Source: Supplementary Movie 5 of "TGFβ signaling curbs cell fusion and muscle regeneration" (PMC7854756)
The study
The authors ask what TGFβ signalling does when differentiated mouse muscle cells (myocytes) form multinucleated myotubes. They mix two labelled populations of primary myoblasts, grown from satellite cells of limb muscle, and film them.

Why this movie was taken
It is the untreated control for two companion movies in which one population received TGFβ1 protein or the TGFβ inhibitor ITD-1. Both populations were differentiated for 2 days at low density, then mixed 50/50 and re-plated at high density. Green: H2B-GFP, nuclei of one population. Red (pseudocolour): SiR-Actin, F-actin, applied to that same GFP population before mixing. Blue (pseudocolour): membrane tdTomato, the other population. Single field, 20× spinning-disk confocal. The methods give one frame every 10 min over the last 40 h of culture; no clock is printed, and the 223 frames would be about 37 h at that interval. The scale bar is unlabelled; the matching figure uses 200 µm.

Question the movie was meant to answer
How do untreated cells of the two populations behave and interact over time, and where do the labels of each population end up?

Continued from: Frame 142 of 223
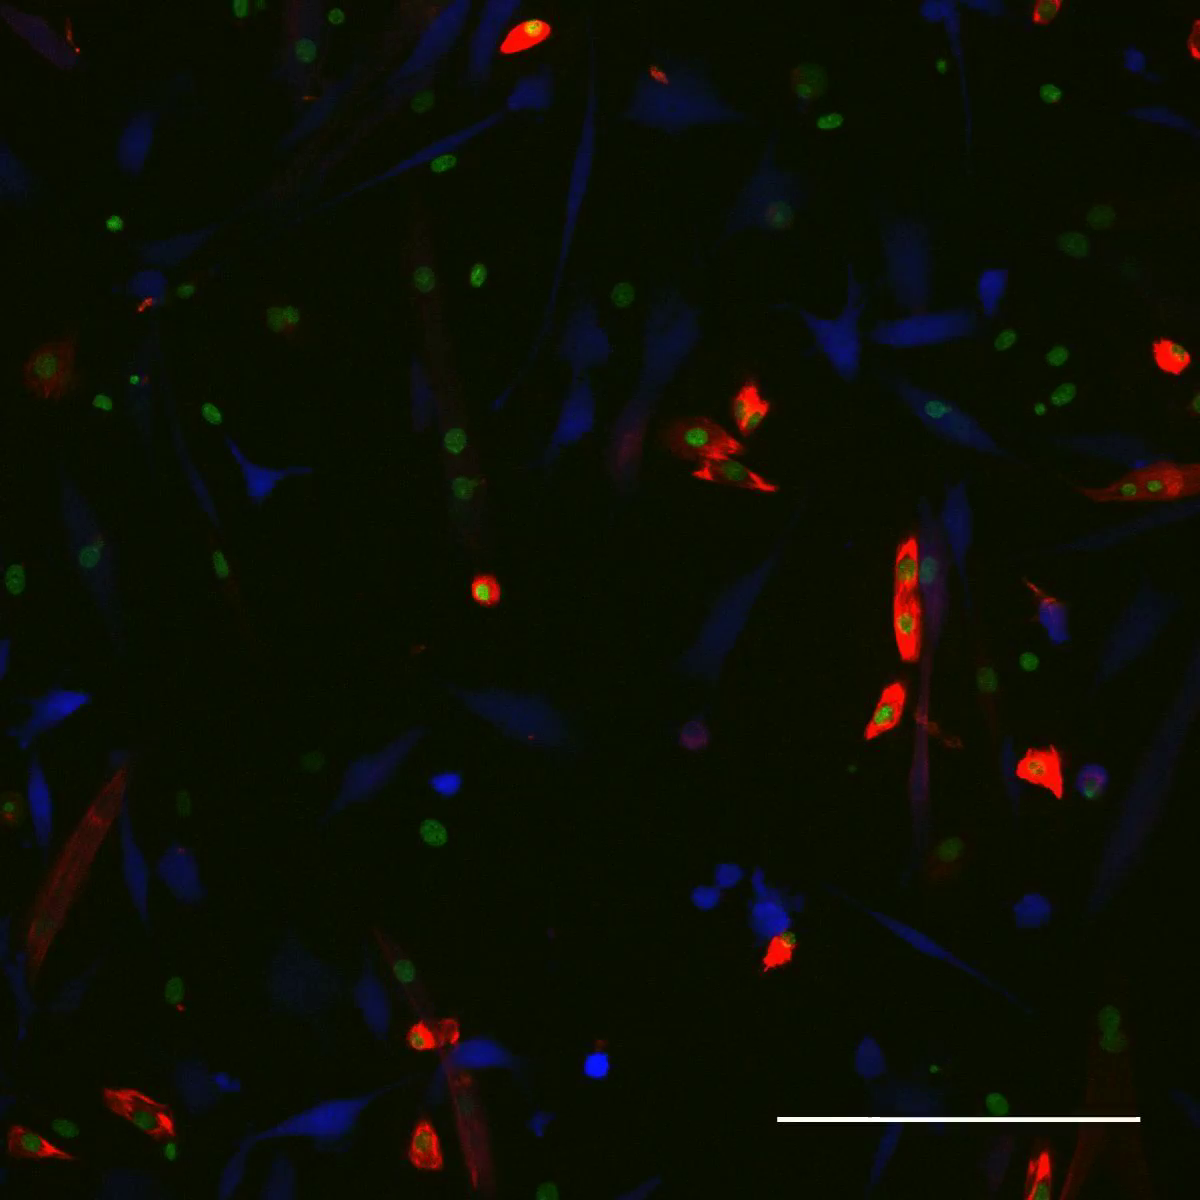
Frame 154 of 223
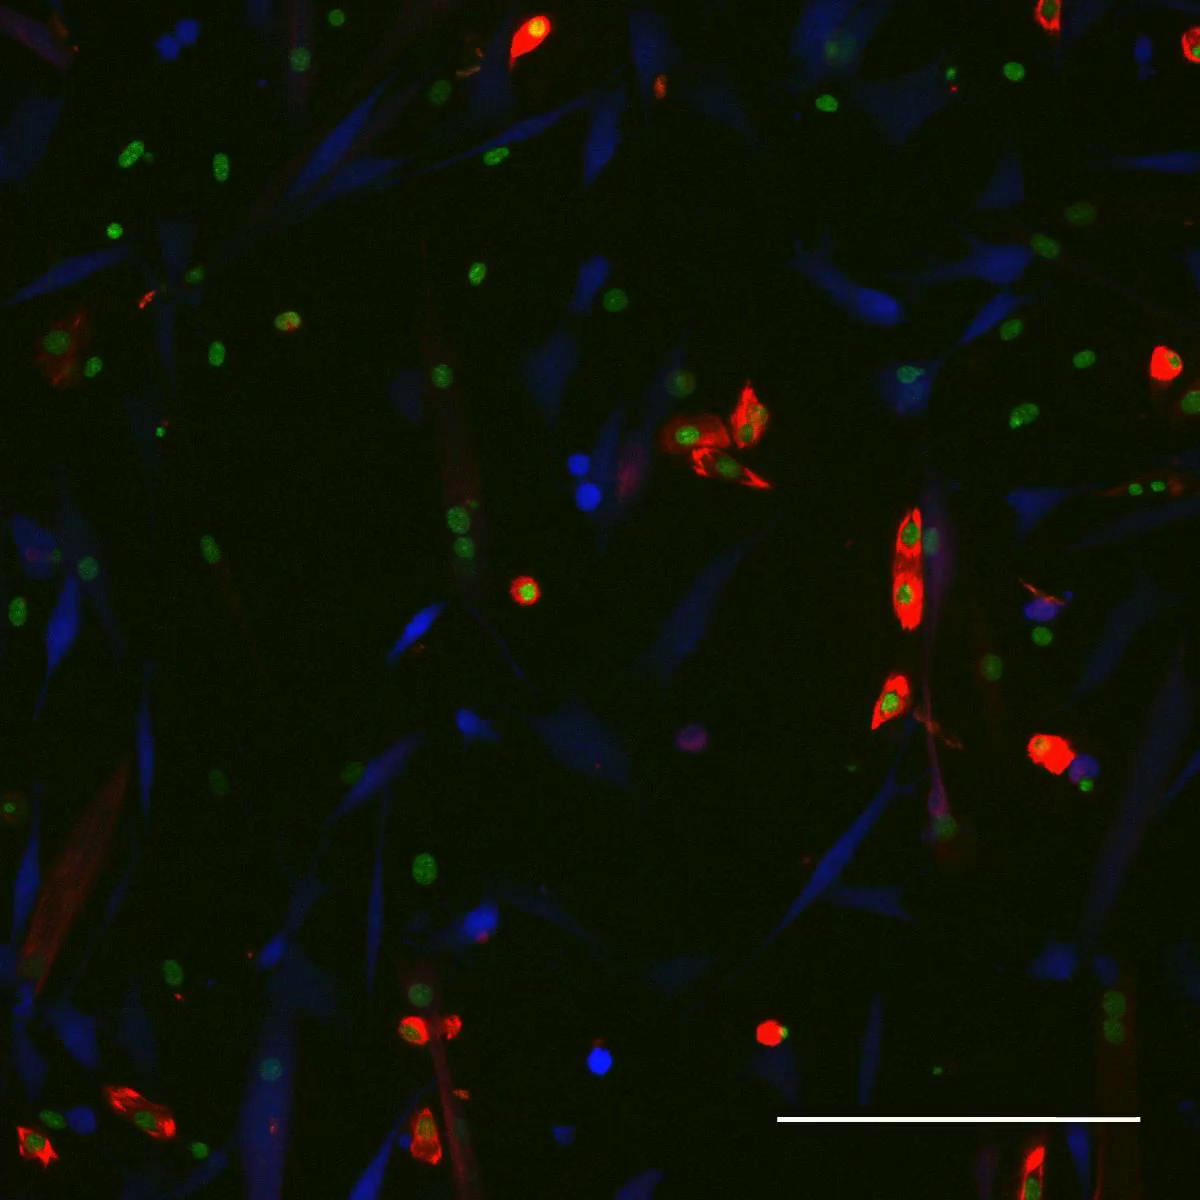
The tdTomato population is still proliferating. A rounded cell in mid-field stays single for over half an hour, then becomes a doublet, fitting cytokinesis, so not all of these cells have stably withdrawn from the cycle. Several rounded tdTomato bodies near the collapsed actin-bright cell have re-spread, so rounding there was not death. That actin-bright cell is abandoned as its tdTomato neighbour spreads into a spindle and migrates off unmixed; its small GFP body now sits at the rim, suggesting a dying cell.

Death can also strike multinucleated cells: the actin-rich spindle at the right edge thins to threads while its two nuclei become small and compact, probably condensing.

Another tdTomato spindle carries a GFP nucleus up from the bottom edge, a likely hybrid. The leading syncytium keeps its nucleus, and its lower end now meets a dim GFP-population cell, a possible next partner. In the old dim spindle, all three nuclei shift the same way, the trailing one most.

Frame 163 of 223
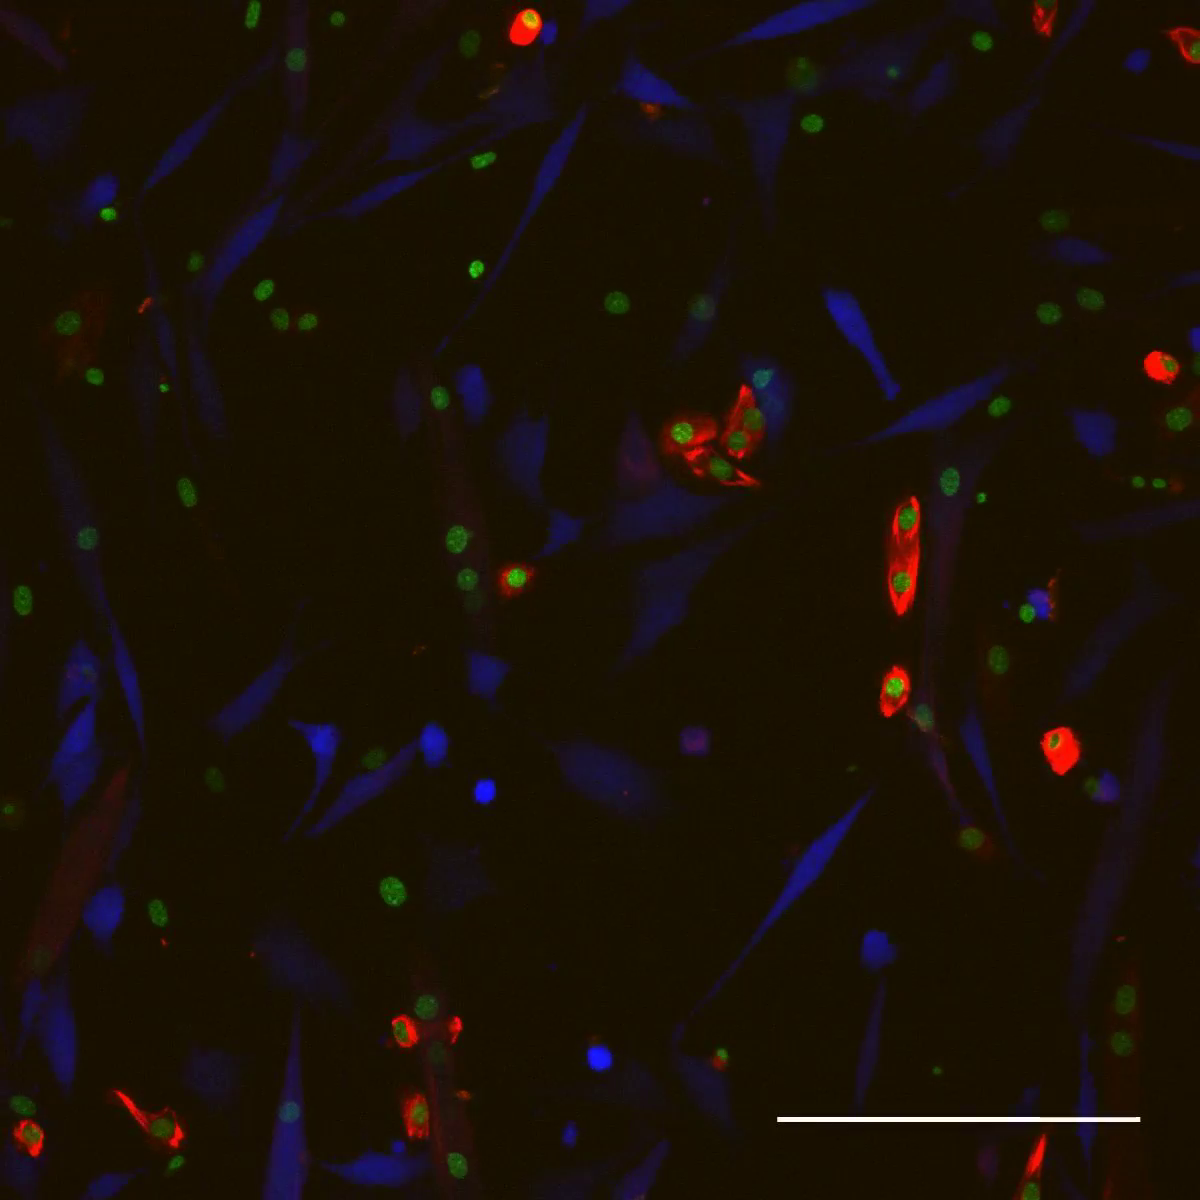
The leading mixed syncytium gains a second H2B-GFP nucleus, and the old one makes room. A GFP nucleus with no visible actin or membrane label sits just beyond the syncytium's upper end; within 10 to 20 min a tdTomato process encloses it, and by half an hour later it lies inside the broadened upper end. This favours fusion with a GFP-population cell that had lost its SiR-Actin. Meanwhile the original nucleus runs about 120 µm down into the thin lower stem in roughly 70 min, probably pulled by microtubule motors. A compact GFP fragment attached to the newcomer is left outside. The dim GFP-population cell at the lower tip keeps its own nucleus.

The hybrid from the right edge migrates about 80 µm with its GFP nucleus inside and reaches the actin-rich cluster, a possible next partner with labels still distinct. The hybrid at the bottom edge narrows without losing its nucleus.

Label transfer without fusion is also likely. In one tdTomato cell, a SiR-Actin speck moves from edge to centre and disappears as the cell flattens, suggesting uptake and degradation or shedding. The abandoned actin-bright cell shrinks to a small remnant, strengthening the case for death. The mid-field tdTomato doublet re-spreads, and the bright binucleate spindle stays unmixed.

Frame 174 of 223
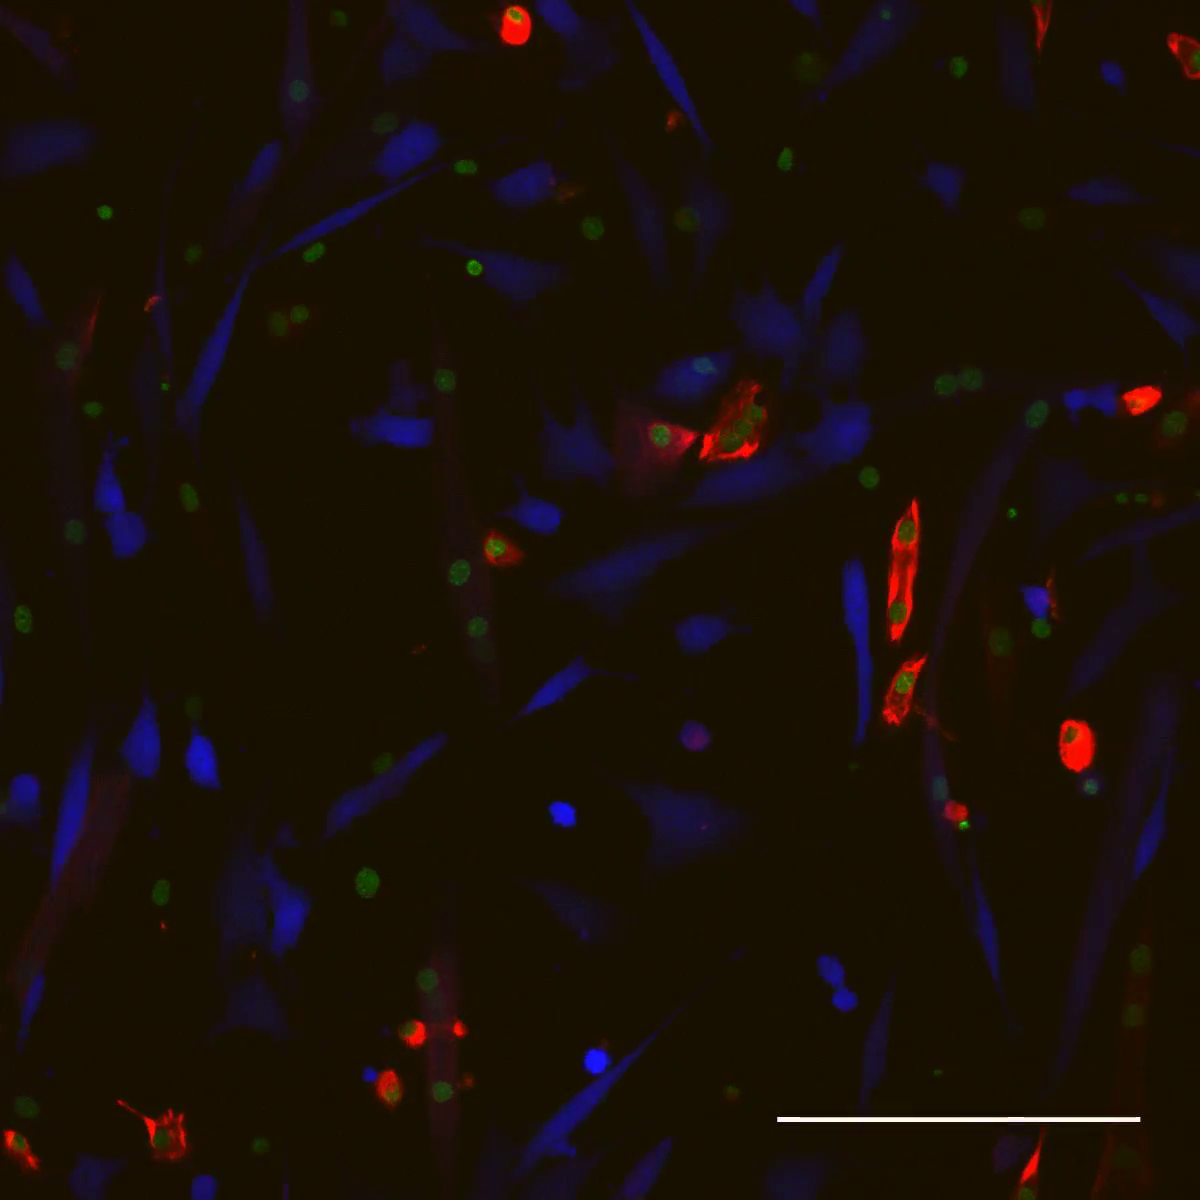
The leading mixed syncytium now strengthens the case for two nuclei in one cytoplasm. Its H2B-GFP nuclei move in opposite directions, from roughly 130 to 215 µm apart, while both stay within the tdTomato outline, whose upper part stretches and bends. Motor-driven spacing and cell elongation probably both contribute. The suggested next partner at its lower end instead collapses to an actin-bright clump with a compact, bright GFP body, probably dying.

A second syncytium is assembling at the left edge. A tdTomato spindle with a GFP nucleus reaches an actin-rich GFP-population cell; over about an hour that cell's SiR-Actin thins and faint tdTomato extends around its nucleus, so fusion of a hybrid with a further partner is likely.

In the central cluster, the visiting hybrid moves away without mixing. One actin-bright cell spreads against a faint tdTomato cell, and SiR-Actin now extends across their overlap, suggesting early fusion or superposition. Its neighbours pack into one outline holding three nuclei, probably same-population fusion.

The actin-bright cell lying across the lower mixed spindle stays there with its outline distinct, so it remains unmixed; the actin-bright cell below it has moved clear. A tdTomato cell rounds up and becomes a doublet. The bright binucleate spindle lengthens, still unmixed.

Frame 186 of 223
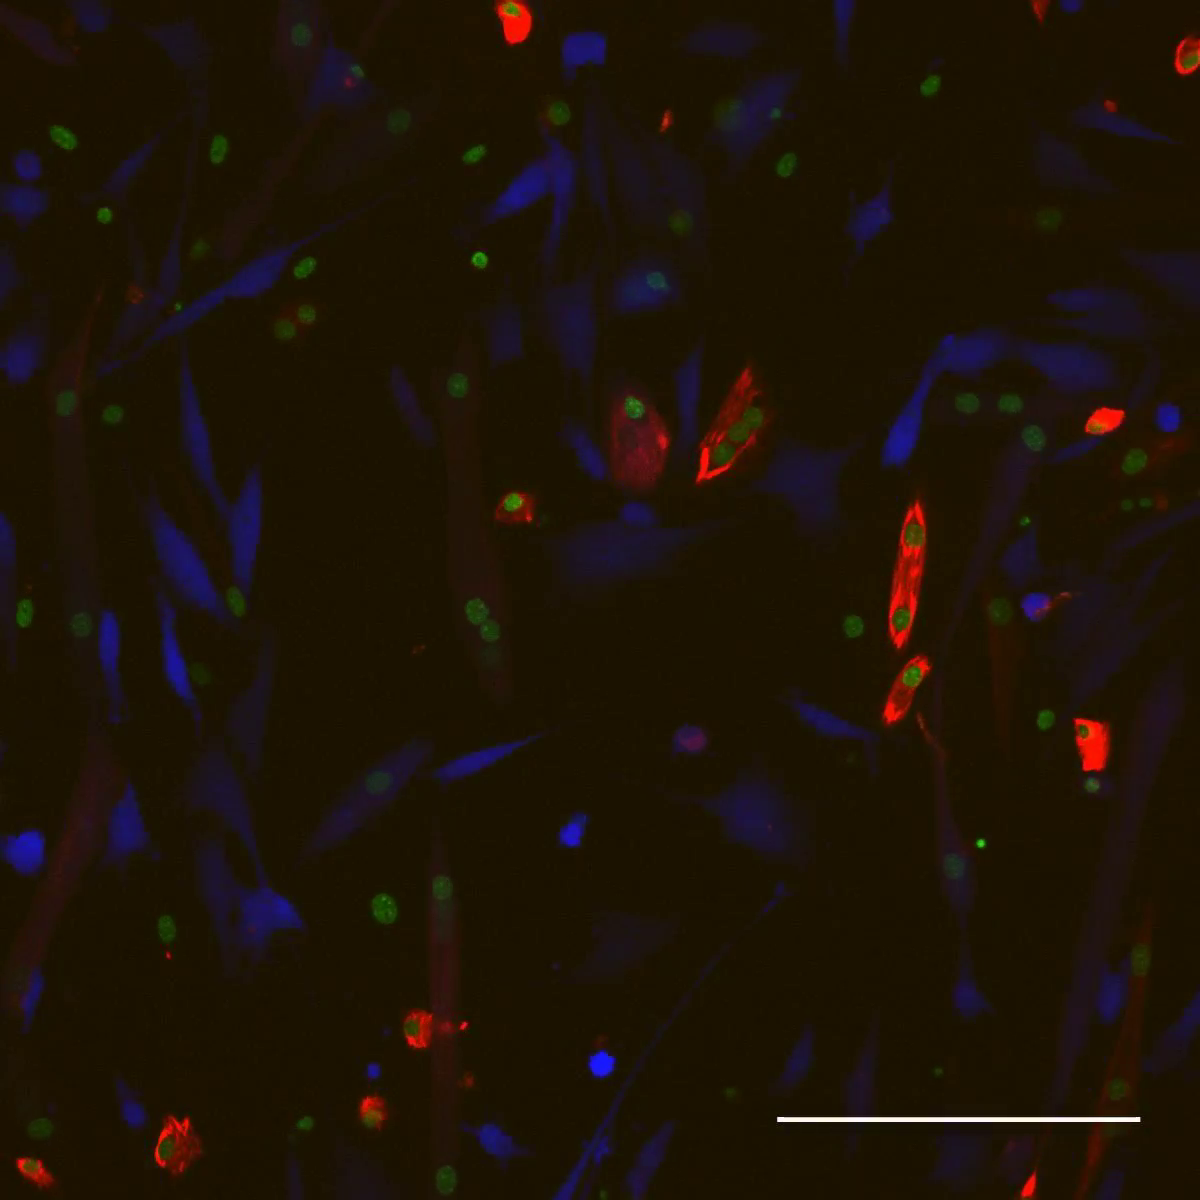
A fusion that takes minutes after hours of contact occurs left of centre. A GFP nucleus has rested at a tdTomato spindle's edge for at least 5 h with no tdTomato over it. Within one 10-min interval tdTomato covers the nucleus, the cell's labelled area grows by about 40% and its mean brightness falls by about a quarter, with the total nearly unchanged. One spindle's membrane spreading over the GFP cell explains this better than a neighbour sliding across, so membrane merger is likely.

The myotube-like cells are also spacing their nuclei. In the dim SiR-Actin spindle near the bottom, two H2B-GFP nuclei slide in opposite directions, from about 60 to 160 µm apart, supporting motor-driven transport in a shared cytoplasm. In the old dim spindle, two of the three nuclei instead converge, so spacing remains dynamic.

In the central cluster, diffuse SiR-Actin and tdTomato now fill one compact oval with a single GFP nucleus, favouring fusion; its multinucleated neighbour elongates separately. The leading syncytium's nuclei separate further, but its connecting stem is now so faint that continuity is less certain. The dying cell's actin clump beside it disappears, leaving a bright GFP body. The bright binucleate spindle loses its tdTomato neighbour, still unmixed.

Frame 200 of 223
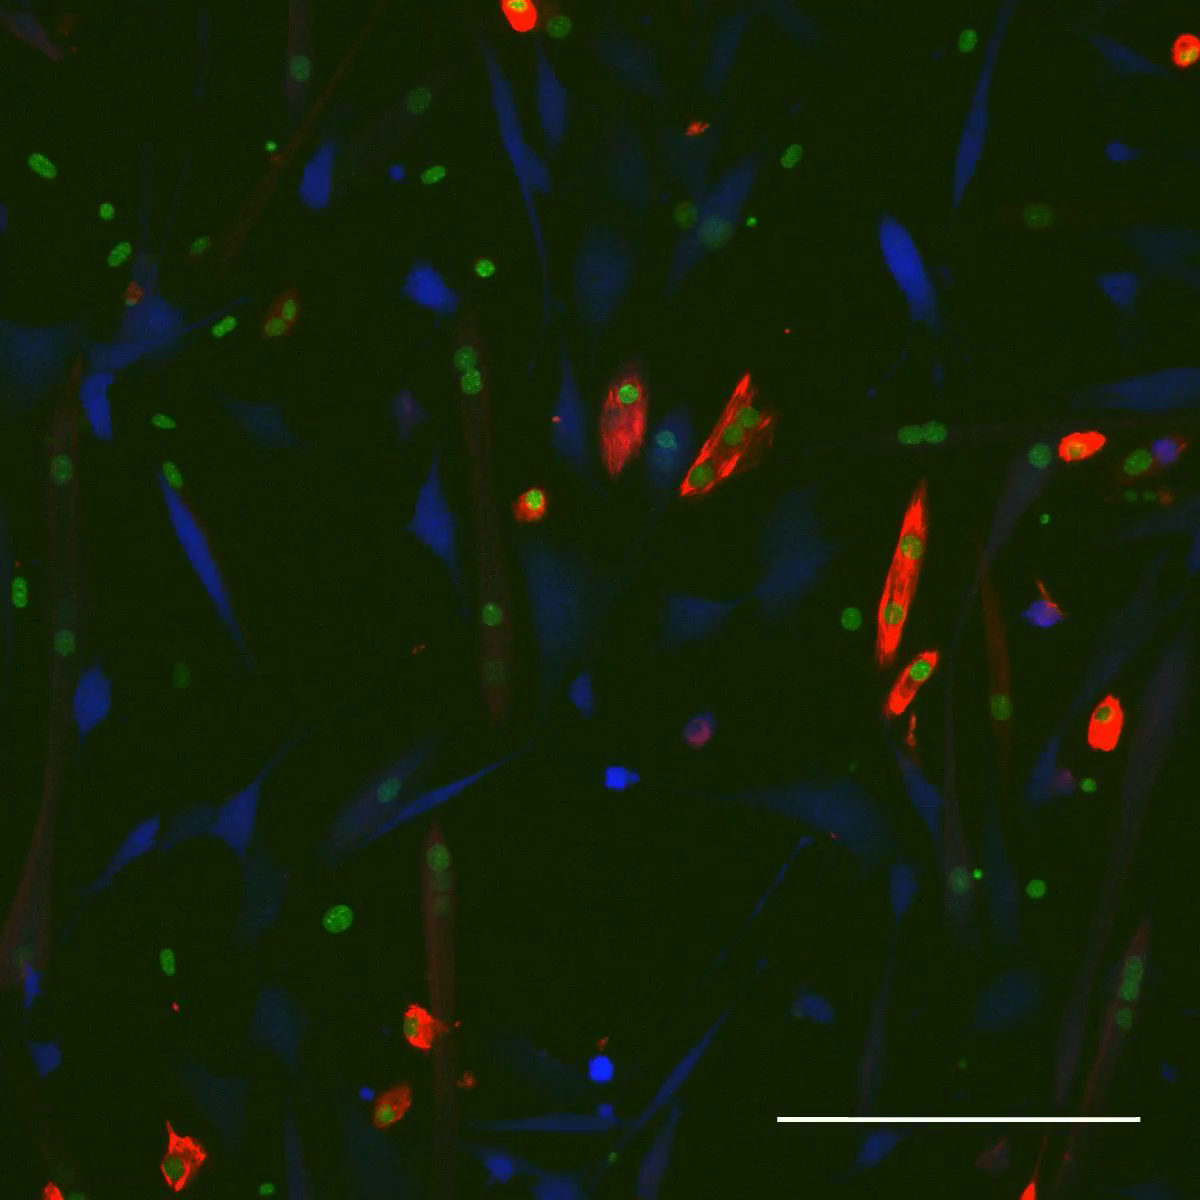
Partners are joining to make long mixed syncytia. At the left edge, the hybrid spindle's lower end meets a SiR-Actin-rich cell; their outlines become continuous, actin cables and tdTomato then run along one thin tube, and a GFP nucleus travels about 90 µm down it within half an hour. Fusion in series probably built this tube. Toward the bottom right, tdTomato rises about fourfold along a SiR-Actin spindle within 10 min and stays, a probable further fusion; its third nucleus, already visible lower in the same outline, moves up to group with the other two.

Directed nuclear transport is also pronounced in the old dim spindle. One H2B-GFP nucleus leaves the lower pair, crosses the middle of the cell and joins the nucleus near the top, about 125 µm away, within roughly two hours, supporting a shared cytoplasm. A faint GFP signal near the lower end may be a fourth nucleus.

Left of centre, the GFP nucleus stays within the dim tdTomato spindle, favouring a stable hybrid. The central hybrid migrates back between two actin-rich cells with its nucleus inside, without clear further mixing. The leading syncytium's stem is traceable again. The bright binucleate spindle lengthens by about a fifth as its nuclei draw closer, still unmixed.

